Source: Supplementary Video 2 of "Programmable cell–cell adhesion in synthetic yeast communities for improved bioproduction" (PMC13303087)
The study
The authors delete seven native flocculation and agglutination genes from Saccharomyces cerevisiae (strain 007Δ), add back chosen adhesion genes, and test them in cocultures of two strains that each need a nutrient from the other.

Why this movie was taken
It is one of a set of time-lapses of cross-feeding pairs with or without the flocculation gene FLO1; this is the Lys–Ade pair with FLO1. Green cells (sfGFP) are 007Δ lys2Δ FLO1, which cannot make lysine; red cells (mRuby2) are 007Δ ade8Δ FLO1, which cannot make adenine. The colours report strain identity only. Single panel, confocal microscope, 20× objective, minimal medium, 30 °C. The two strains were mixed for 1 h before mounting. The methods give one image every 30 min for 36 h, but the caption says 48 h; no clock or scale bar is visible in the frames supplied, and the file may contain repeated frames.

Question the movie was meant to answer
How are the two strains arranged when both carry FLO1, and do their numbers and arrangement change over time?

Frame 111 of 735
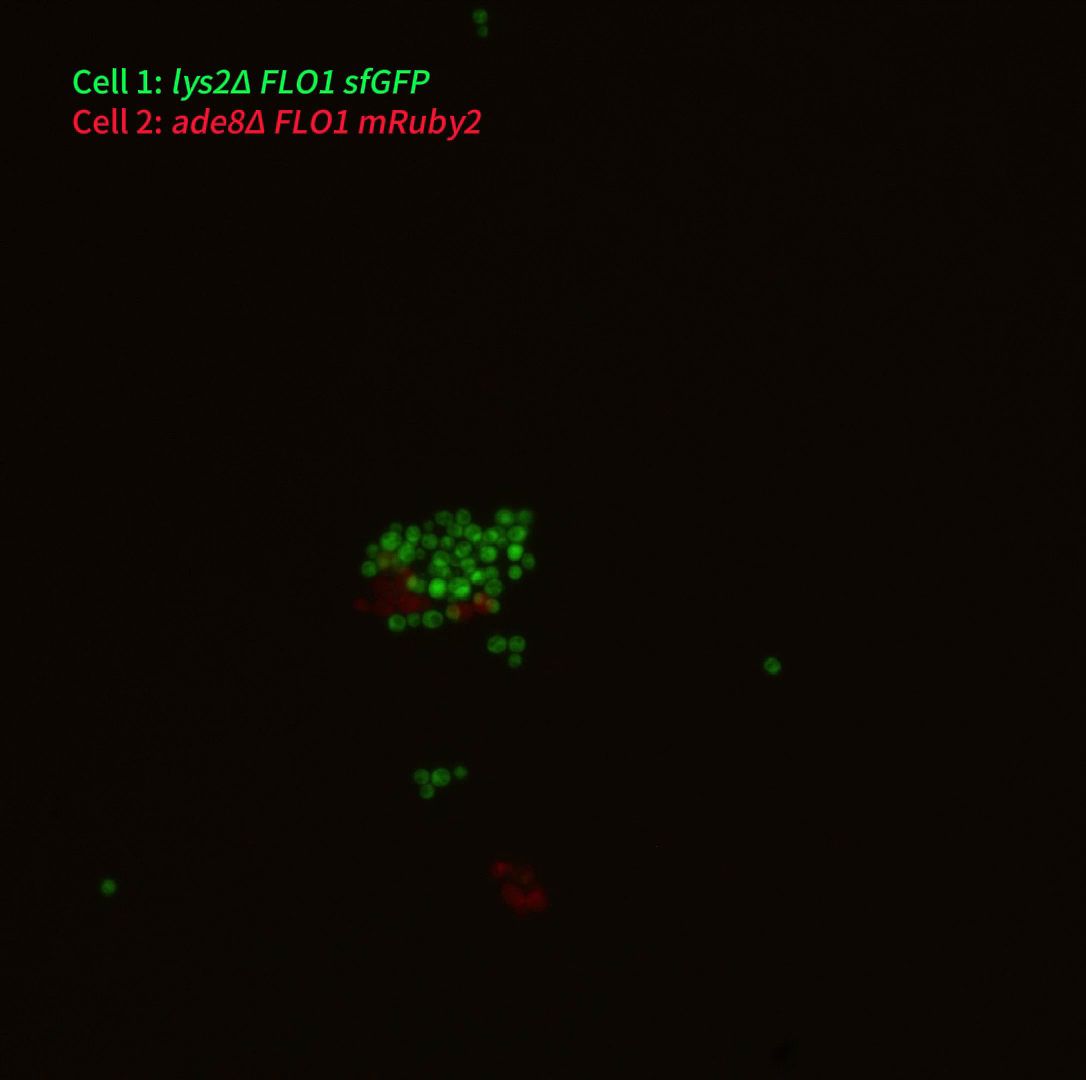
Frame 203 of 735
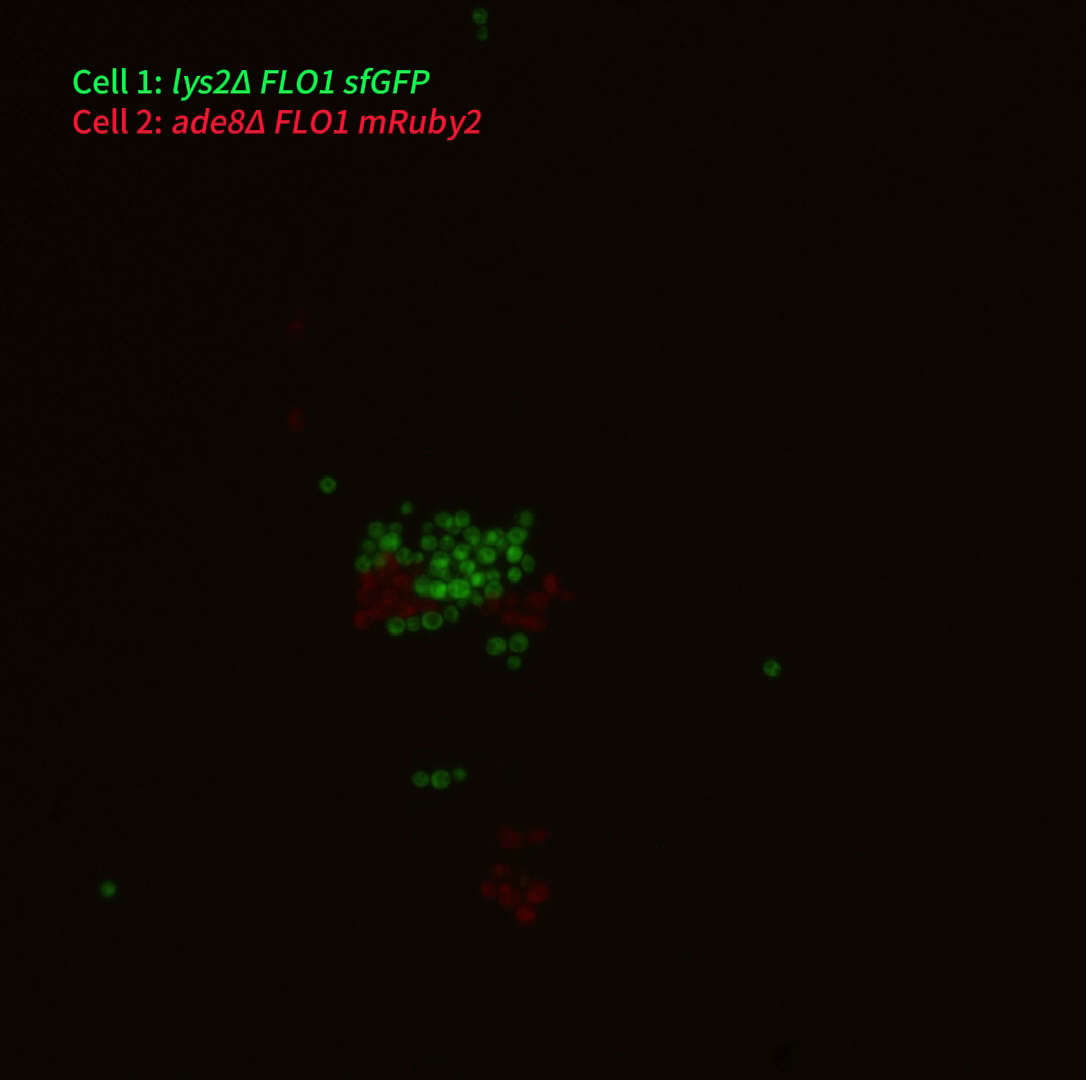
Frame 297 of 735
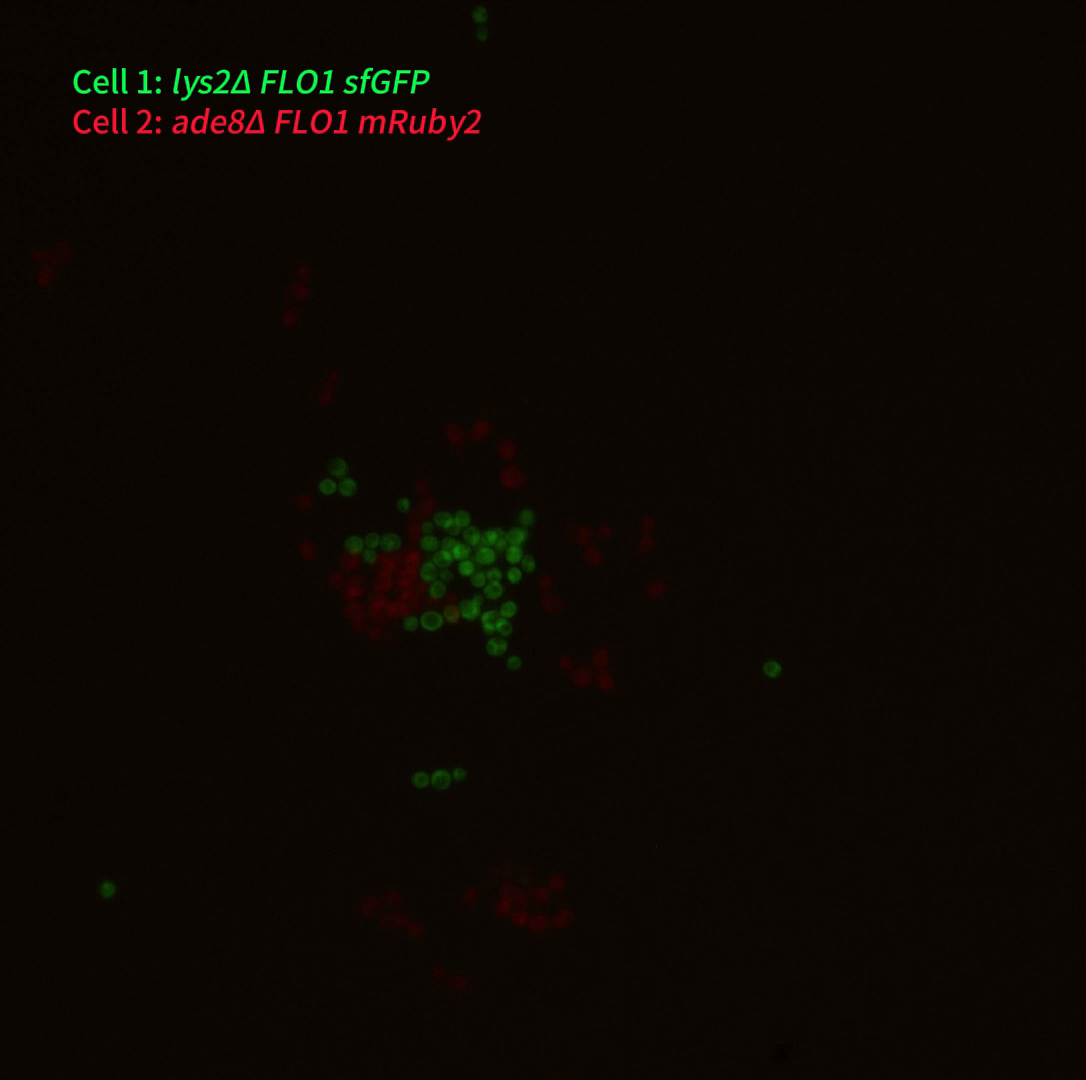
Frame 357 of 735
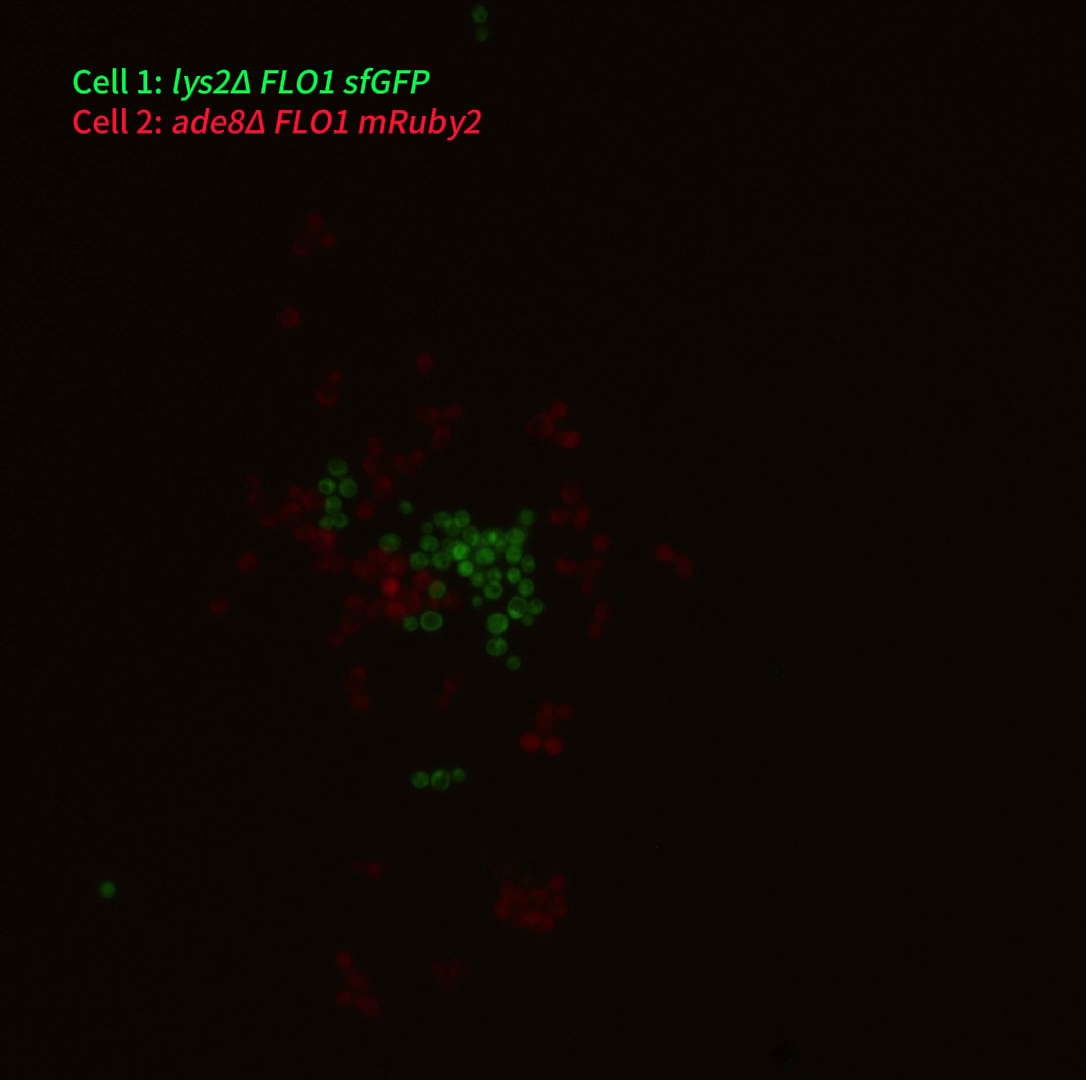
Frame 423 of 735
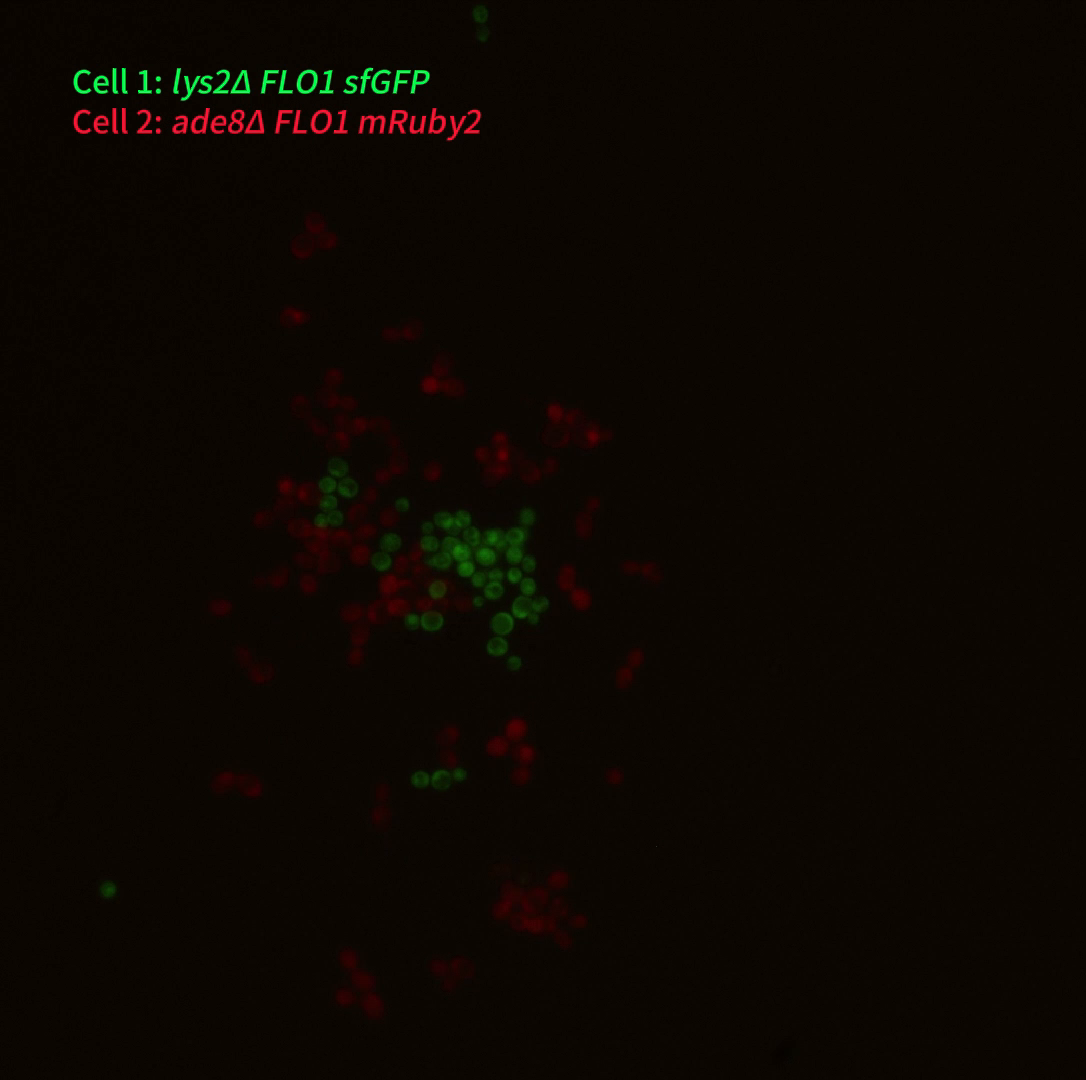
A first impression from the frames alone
Large lys2Δ cells are lost while their small neighbours persist. Seen: in the distant pair the apparently larger cell goes between frames 42 and 63, and the smaller one stays unchanged to 721. At the floc's lower-left edge the large hollow cell is gone by 479 while its small neighbour remains. In the trio the large middle cell collapses and the small right-hand cell survives. Inference: starved lys2Δ cells may follow two fates, small arrested survivors or cells that keep enlarging and then die or detach. Counterexamples: some small cells also vanish (the fourth member of the isolated group by 203, right-edge cells around 509), and only the trio loss looks like death in place.

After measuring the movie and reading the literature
Starved yeast cells vanish, large and small alike
Some lysine-requiring yeast cells in this movie swell and some collapse where they sit, but only 8 of 17 cells that disappeared were larger than the typical green cell at that moment, so 'large die, small survive' rests on a few chosen examples.

The decisive tests are missing: no viability dye, lysine-fed control, lineage or focal stack exists for this movie, and tracking of every green cell proved unreliable. The test that could be run, size against loss, went against the claim.

When lysine runs short, a yeast cell that cannot make it has to stop and wait. Do big lys2Δ cells die while small ones wait successfully?

The three cited pictures are real. In the distant pair the larger cell goes at frame 63 and its partner stays to 721. At the floc edge a cell swells from radius 8.7 to 11.4 pixels and is gone at 461; its small neighbour stays. In the isolated trio two cells, not one, go at 639, leaving a ragged green remnant, and the small right-hand cell survives.

They do not make a rule. I checked 17 losses and ranked each lost cell among those visible in the same images. Only 8 of 17 were above the median; mean rank was 0.52 where chance gives 0.50. Small cells vanish too, and the largest tracked cell is still there at the end. The cell lost from the distant pair was itself only average in size.

Some measurements lean the other way. Five of 17 lost cells were in the top size fifth (3.4 expected), in-place losses averaged 0.62, and all 3 cells that collapsed leaving debris ranked above the median. Two of those were one episode, and I made that split after the fact. A weak effect on in-place death is therefore possible.

The losses differ in kind. Five of 17 left a residue or ghost; 12 of 17 vanished in one image step. After the first, a green object appears up and left at 73-91, so that cell may have drifted off.

The matching movie without FLO1 also shows large cells lost with residue, in 3 of 4 groups. Only 1 of 4 fits fully, a large cell lost and a small partner lasting; elsewhere small cells go, another large cell stays, or both survive. So flocculation is not required for such losses.

The best reading is that some starved lys2Δ cells swell and die, mixed with detachment or focus loss. That these are deaths, and that starvation causes them, is inferred. Poor survival and swelling of lysine-starved lys− yeast are already published in bulk (PMC7470746). The source paper does not mention it in the text and figures checked; its bulk growth figures were not opened.

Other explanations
(a) Two size-linked fates. For: the three cited groups, 3 of 3 debris-leaving collapses above median size, 1 of 4 control groups fully fitting. Against: 9 of 17 losses at or below median, small cells lost, largest tracked cell kept, only 1 of 4 control groups. About 20%.
(b) All losses are detachment or focus change. For: 12 of 17 abrupt, the moving green object at 73-91, a mobile large cell before its loss at about 629. Against: residues or ghosts in 5 of 17 here and 3 in the control. As sole cause about 5%; as contributor likely.
(c) Bleaching, compression or repeated frames. For: general dimming (lone cell mean 73 to 33) and repeats. Against: single cells drop out in one image while neighbours stay visible. About 2%.
(d) Mother age rather than size. For: larger partner of several pairs goes first. Against: small and bud-sized cells also go. Lineage not recorded, so untested. About 8%.

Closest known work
NEAREST: PMC7470746 (opened, passages). Lysine-starved lys− yeast (lys2Δ) survive poorly through nutrient-growth dysregulation, rescued by rapamycin or glucose removal; an initial about 2-fold fluorescence rise is attributed to swelling. Same: genotype, swelling, loss of fluorescence. Differs: population fluorescence; no single-cell size-versus-fate analysis in the passages read. Left as new: only the single-cell size question, for which the test here was negative or underpowered.
PMC6402699 (opened, passages): lysine-/adenine-requiring cooperating pair; chemostat death rates (lys− 0.0024 per h); about 20% size rise in the starved adenine-requiring strain. Bulk measurements.
PMC8780165 (search result only): purine-starved ade8 cells arrest in G1/G0; concerns the partner strain.
PMC3658268 (search result only): in low metal, mothers keep dividing and daughters arrest in G1; bears on rival (d).
PMC5473767 (search result only): quiescent and nonquiescent starved cells differ in survival.

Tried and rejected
Automatic tracking of all green cells gave 77 long tracks, but identity switches made track ends unreliable as losses; 17 hand-checked events were used instead. A first segmentation returned nothing. Drift is large only up to about frame 29, then within a few px, so stage drift does not explain later losses. A last close-up of the control trio was not returned because calls ran out; the trio is judged from a check. Control cell sizes were not measured.

